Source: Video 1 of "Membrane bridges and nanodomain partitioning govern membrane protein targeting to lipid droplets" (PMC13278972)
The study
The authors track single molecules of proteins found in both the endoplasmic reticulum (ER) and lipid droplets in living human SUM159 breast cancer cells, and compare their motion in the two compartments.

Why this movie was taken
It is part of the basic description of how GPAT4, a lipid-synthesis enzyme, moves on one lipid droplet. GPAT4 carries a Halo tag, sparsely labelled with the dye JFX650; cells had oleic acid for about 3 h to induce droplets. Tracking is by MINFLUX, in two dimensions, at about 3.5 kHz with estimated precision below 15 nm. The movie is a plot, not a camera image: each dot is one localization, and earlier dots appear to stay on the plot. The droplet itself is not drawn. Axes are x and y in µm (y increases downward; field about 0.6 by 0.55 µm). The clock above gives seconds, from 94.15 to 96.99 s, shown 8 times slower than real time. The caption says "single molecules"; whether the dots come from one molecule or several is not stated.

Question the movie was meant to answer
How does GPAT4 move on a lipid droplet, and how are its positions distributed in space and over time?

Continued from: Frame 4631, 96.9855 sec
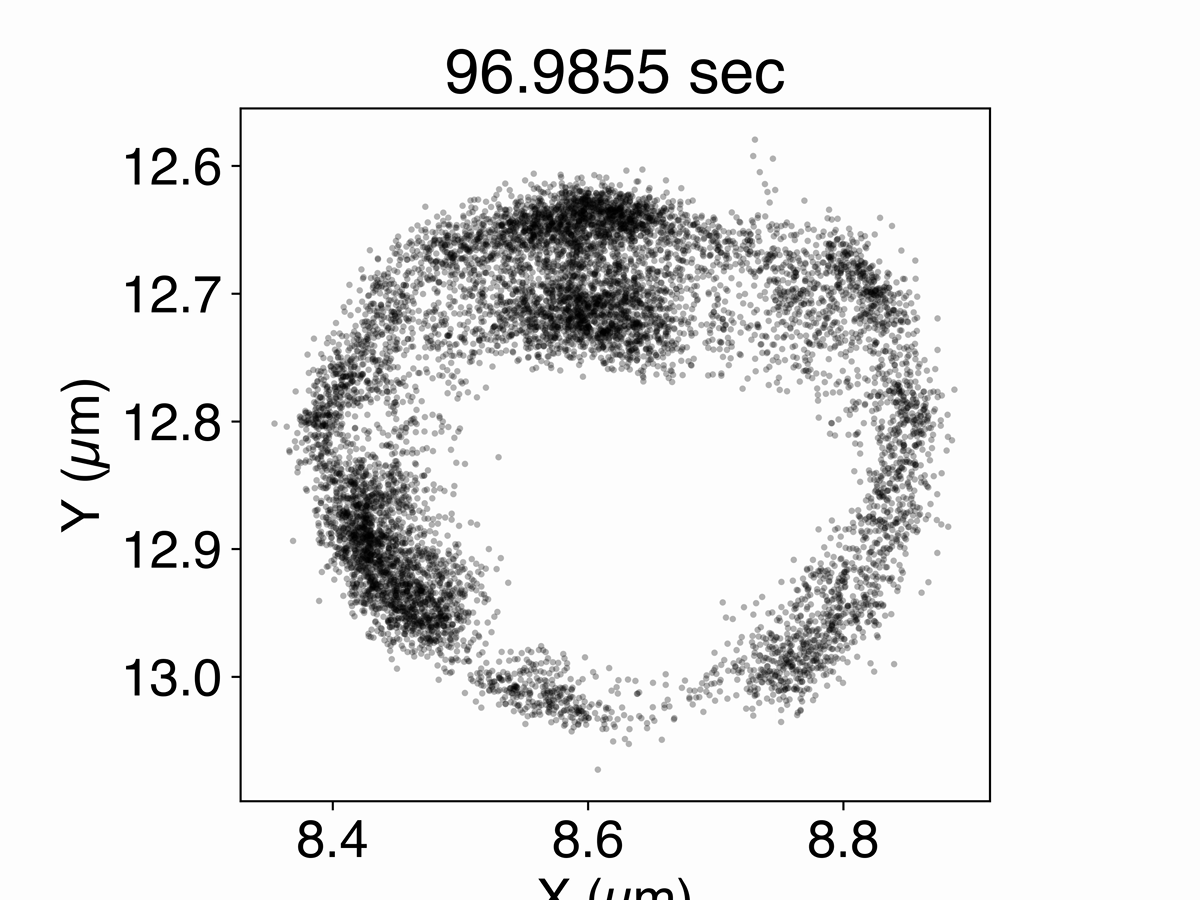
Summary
GPAT4 builds glycerolipids and, from other work, sits in membranes through a hydrophobic hairpin. That lets it move from the ER onto the monolayer around a droplet's oil core, where it can supply lipid synthesis locally. In this movie it wanders over a probable droplet surface, alternating local bouts with quick moves. It follows the upper arc from right to left, visits the left interior and lower left by 94.45 s, pauses at the top until about 94.55 s, then ranges to the left shoulder, the face and the right flank, and returns. From about 94.84 to 95.28 s it stays mostly in a patch on the droplet's face. It then goes back over the top and down the left flank, with several reversals, and stays at the lower left from about 95.7 to 96.3 s. After two climbs up the left flank it runs to the bottom by 96.41 s, crosses it between 96.46 and 96.49 s, and shuttles along the right side, reaching the upper-right shoulder by 96.80 s. It is moving back down the right flank when the record ends at 97.05 s. The positions enclose a ring about 0.49 by 0.42 µm. Each group of positions connects to the next, so a single molecule explains the track well but is not proven.

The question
The movie answers it largely. GPAT4 is mobile and reverses often, which fits lateral diffusion in a fluid monolayer and not directed transport or permanent attachment. Over 10 to 20 ms its flattened motion corresponds to an apparent diffusion coefficient of about 0.06–0.07 µm²/s, falling to about half that over 160 ms. Droplet size itself limits long displacements. Its positions are uneven: dense patches form in turn at the top (94.55 s and again 95.38–95.47 s), face (94.84–95.28 s), lower left (95.7–96.3 s) and upper-right shoulder (96.94–97.02 s), while the center stays nearly empty. The long face and lower-left stays outlast what a free random walk on such a sphere would usually give, which supports temporary confinement; the authors describe transient, repetitive confinement in nanodomains. The last frames show the rounded outline best. The movie cannot say whether binding, crowding or a barrier causes the confinement, because it is one short record flattened to two dimensions.

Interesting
1. The center stays empty. A uniformly sampled sphere should put about 13% of positions within half the droplet's radius, but only about 3% fall there, which a free random walk of this length seldom gives. GPAT4 may be excluded by an ER or organelle contact. I have low confidence: positions also arrive more slowly toward the center, as if the dye dims there, so the top and bottom surfaces may lie partly outside the tracking depth. Three-dimensional MINFLUX with an ER marker would test this.

2. Two stays look like corrals more than stops. GPAT4 remained within 0.06 µm of one point on the face for about 0.38 s, and within 0.08 µm of one point at the lower left for about 0.6 s, while its short steps stayed nearly as large as elsewhere. This could reflect crowding, a local barrier or a loose tether. I have moderate confidence in the confinement and low confidence in its cause. Comparing many tracks with simulated diffusion on a sphere, and with a hairpin-only construct, would help.

3. The record opens with a straight string of positions leading to the outline at the upper right, all within the first 3 ms; nothing later followed it. Its pace and timing fit MINFLUX homing in on the dye better than an ER bridge. I have low confidence in a bridge. Simultaneous ER imaging, and checking whether other tracks also begin with such strings, would decide.

